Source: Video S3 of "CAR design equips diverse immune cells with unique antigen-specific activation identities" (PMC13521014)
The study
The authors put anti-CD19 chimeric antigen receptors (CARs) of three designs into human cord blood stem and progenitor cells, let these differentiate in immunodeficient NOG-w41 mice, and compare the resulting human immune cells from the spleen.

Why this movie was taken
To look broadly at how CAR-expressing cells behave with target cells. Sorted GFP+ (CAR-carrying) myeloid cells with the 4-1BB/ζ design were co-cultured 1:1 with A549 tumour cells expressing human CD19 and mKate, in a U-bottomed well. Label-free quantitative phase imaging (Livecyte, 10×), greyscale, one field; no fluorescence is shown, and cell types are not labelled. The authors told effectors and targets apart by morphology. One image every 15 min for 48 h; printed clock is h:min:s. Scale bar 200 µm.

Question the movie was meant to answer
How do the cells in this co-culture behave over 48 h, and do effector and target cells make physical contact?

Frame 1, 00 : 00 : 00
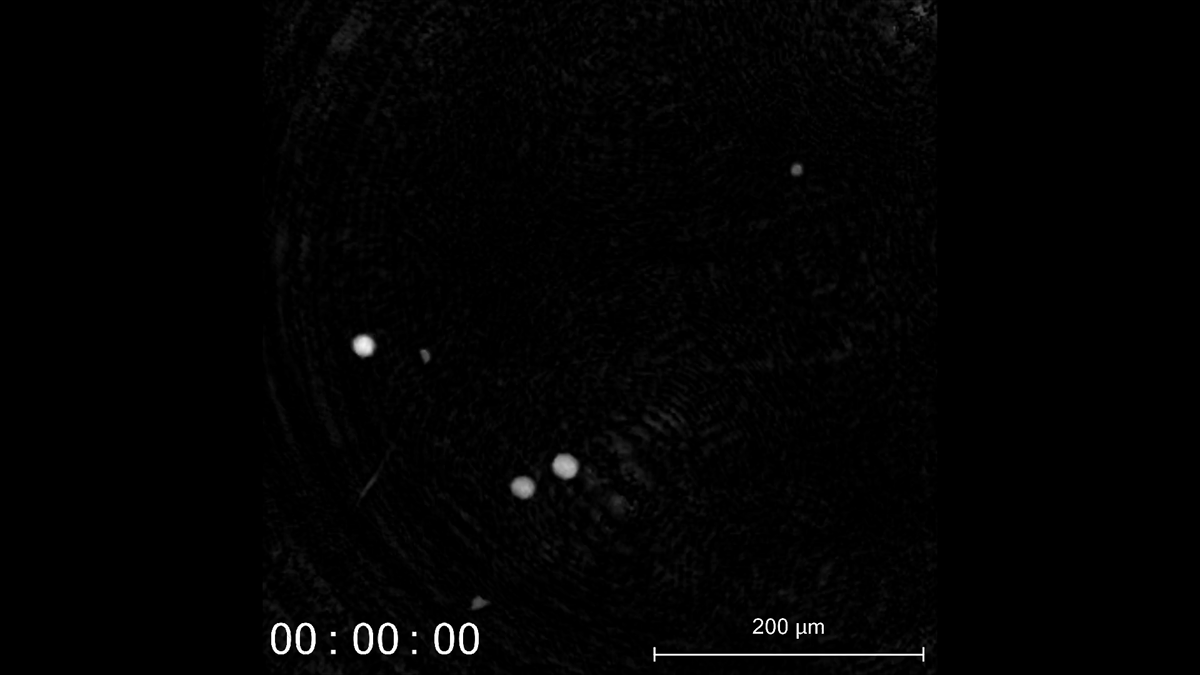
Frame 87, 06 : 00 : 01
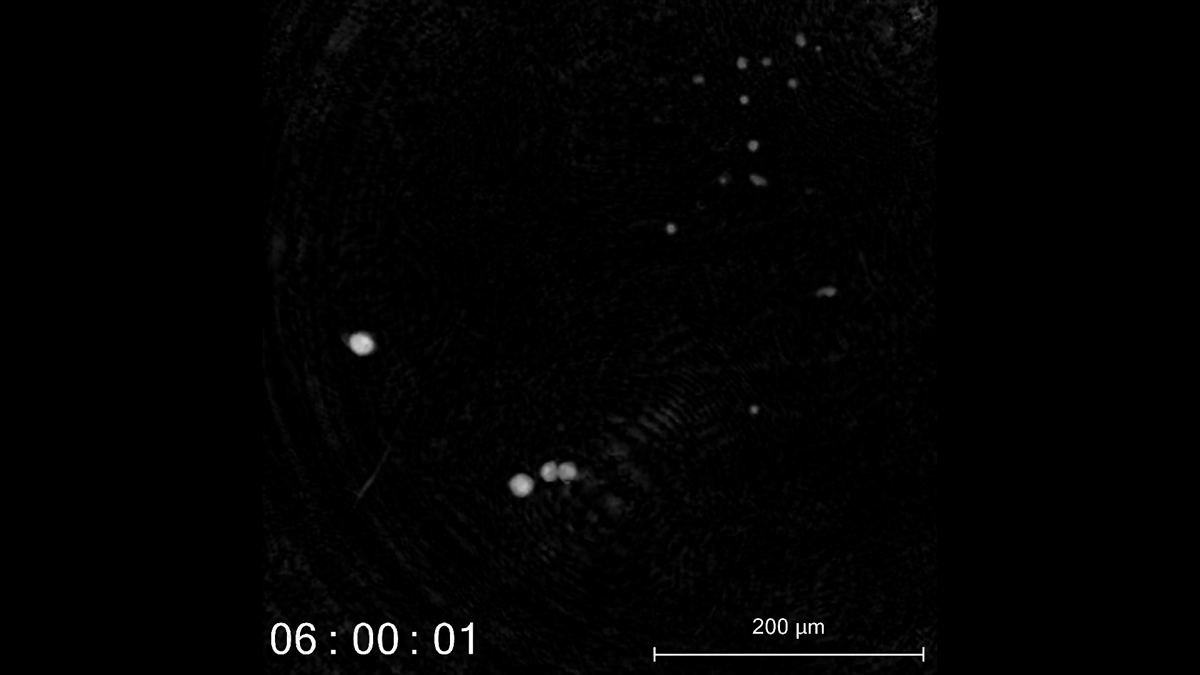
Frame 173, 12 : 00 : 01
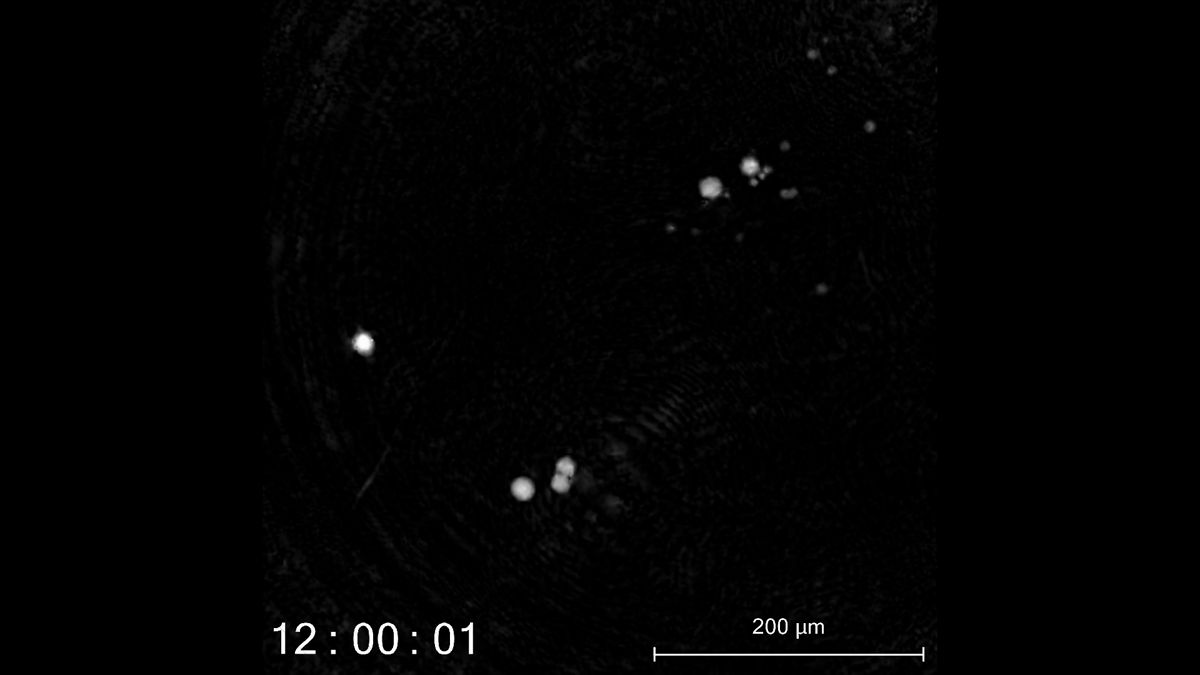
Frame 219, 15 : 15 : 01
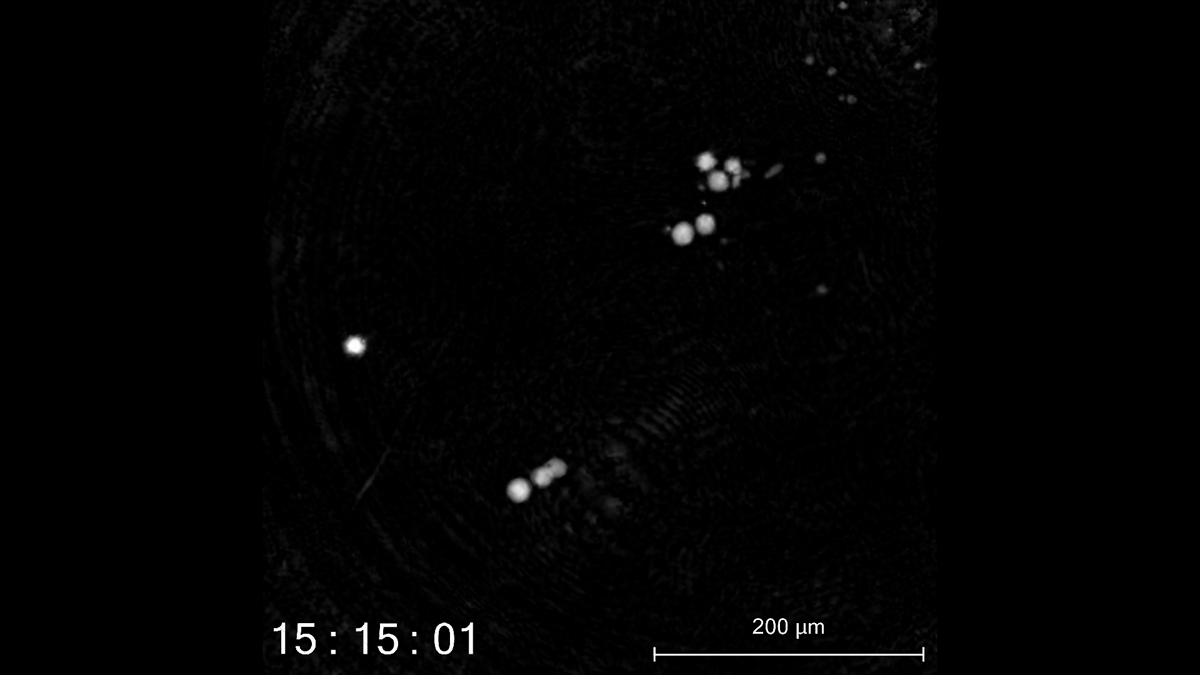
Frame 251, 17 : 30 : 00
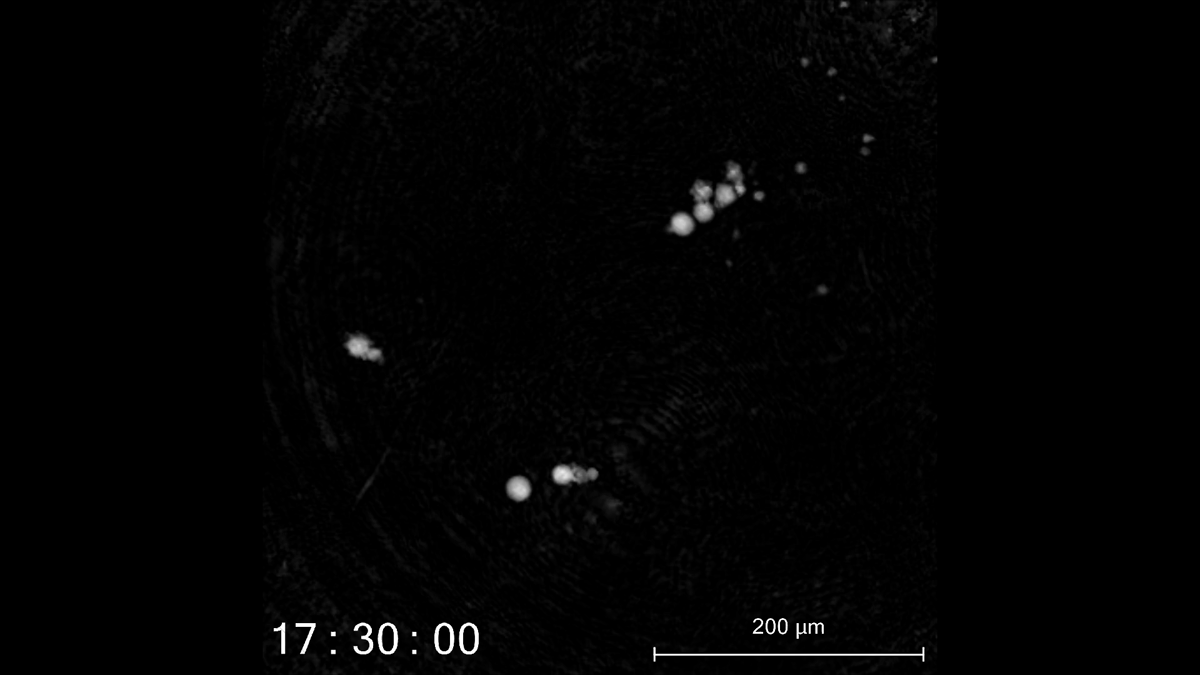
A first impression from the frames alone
Effector-sized cells stop and then lose signal early, before most targets die. Seen: a lone small body is stationary from 05:15 to 06:45 and is only a faint dot by 08:00. The fixed body near the future cluster also looks dimmer and smaller at 08:00 than at 06:45. The notes report a further myeloid-sized body losing about half its phase signal by 11:00 but do not describe the first one. Inference: part of the effector population may die within 6-11 h, independently of target contact and before the first ragged target at 11:30. That would change how later target deaths and the lack of clearance are read. Flattening or a focus change could also lower peak signal.

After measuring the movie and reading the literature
Three small cells lose mass far from targets
In one film of human CAR-carrying myeloid cells with tumour cells, 3 of about 11 small, immune-cell-sized bodies settle, abruptly lose about a third to a half of their optical mass between 7 and 11 hours while far from any tumour cell, and leave fixed remnants, which most simply means that they died and leaked.

The decisive tests, a viability dye, GFP and an effector-only well, are not in these files, so death, cell identity and cause remain inferences. What is seen is narrower: 3 of about 11 free small bodies, in one well, settle and then lose much of their phase signal.

The first reader described fading; measured, it is mainly a step. The lone body is still from 05:00 to 07:15 and loses half its integrated signal in the next 15-min frame. The second declines for an hour, then loses about 30% between 07:00 and 07:15. The third moves and changes shape, rounds by 06:45, drifts down and loses 39% between 10:45 and 11:00, leaving an immobile remnant for 37 h. From 04:30 to each drop no target-sized object comes within 127, 183 or 90 µm; earlier contact is not excluded.

The losses hold in wider circles and area shrinks, so the cells did not spread; other small bodies and a scratch stay steady, so the field did not dim. Departure leaving a footprint is the main rival: one real departure leaves 2-5%, these leave 48-70%, but moving cells close to the second make it weakest there.

A steep mass drop at membrane rupture is a known mark of dying cells in phase imaging (PMC6994697). Thawed, sorted cells were imaged in RPMI with 1% albumin and no listed serum or cytokine, so stress is the ordinary cause. Which death pathway, and whether the CAR matters, is untested.

Several results limit the claim. Other static small bodies in the same film do not step, so early death is not general. The isolated-body pattern is absent at 12 and 21 static sites in the T and NK films to 16 h, where synthetic steps are mostly detected, but those films hold few free bodies. Later, a ragged cell in the NK film does step to a fixed remnant, and the T film has pale ring-like bodies that could be ghosts. Lineage specificity is therefore not supported.

The source paper does not report this in the passages found. Figure 2G shows this field at 11:15, after all three losses. Binding was scored at 12:00-12:30, stated to precede substantial change in effector-to-target ratio, by morphology. Two remnants are plainly visible then, so a shape-based count could include dead cells; whether it did is unknown. This is a caution for counting, and an ordinary case of a known signature.

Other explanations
1. Spreading: about 3%. Signal falls even in a 20-px radius and area shrinks.
2. Focus or field-wide change: about 2%. Other bodies and the scratch are steady.
3. The cell leaves and deposits a footprint: about 10-12%. A real departure in mmc3 leaves 2-5%; these leave 48-70% right after the step. Nothing new appears near the lone body, but a positive change of 76 grey levels occurs within 60 µm of the second and 31 near the third, so departure is weakly excluded for the second.
4. Apoptosis with secondary lysis, necrosis, pyroptosis or NET release: not separable at 15 min without labels.
5. CAR activation-induced death after contact before 04:30: about 10%, not tested.
6. Debris or another cell type rather than effectors: about 10%. The third moves and changes shape, the lone one arrives from elsewhere; identity rests on size and motility.

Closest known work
Nearest: PMC6994697 (opened in passages): phase imaging of apoptosis and lytic death, with steep mass decrease at membrane rupture described as bona fide universal for cell types. Same signature; there, drug-treated prostate lines with caspase and PI labels. Left as new: only an unlabelled example in 3 presumed human CAR-myeloid cells.
PMC9047449 (opened in passages): optical volume falls in necrotic cells. Same measure, different cells and induction.
PMC10138317 (opened in passages): gently isolated neutrophils stay migratory for days; isolation affects how they die. Bears on handling stress only.
PMC10119091 (abstract only): short lifespan limits primary neutrophils for therapy.
Six literature searches; no report found for humanised-mouse CAR-myeloid cells.

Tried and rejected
Spreading and field-wide dimming, rejected. The first detector (4-px wobble) missed the third body; relaxed to 7 px after seeing that, so its hit there is not independent evidence. Sensitivity checked with synthetic steps: 198 of 210 in main. Late hits in main mostly fall in target debris and were not used. Comparison-film hits were inspected: background structure, departures, a small body on a target that moves, and one ragged cell that does step to a remnant. My earlier statement that T and NK films show no such event is narrowed to isolated small bodies in the first 16 h. A survival curve was not possible: the counts are per frame and targets absorb free bodies.

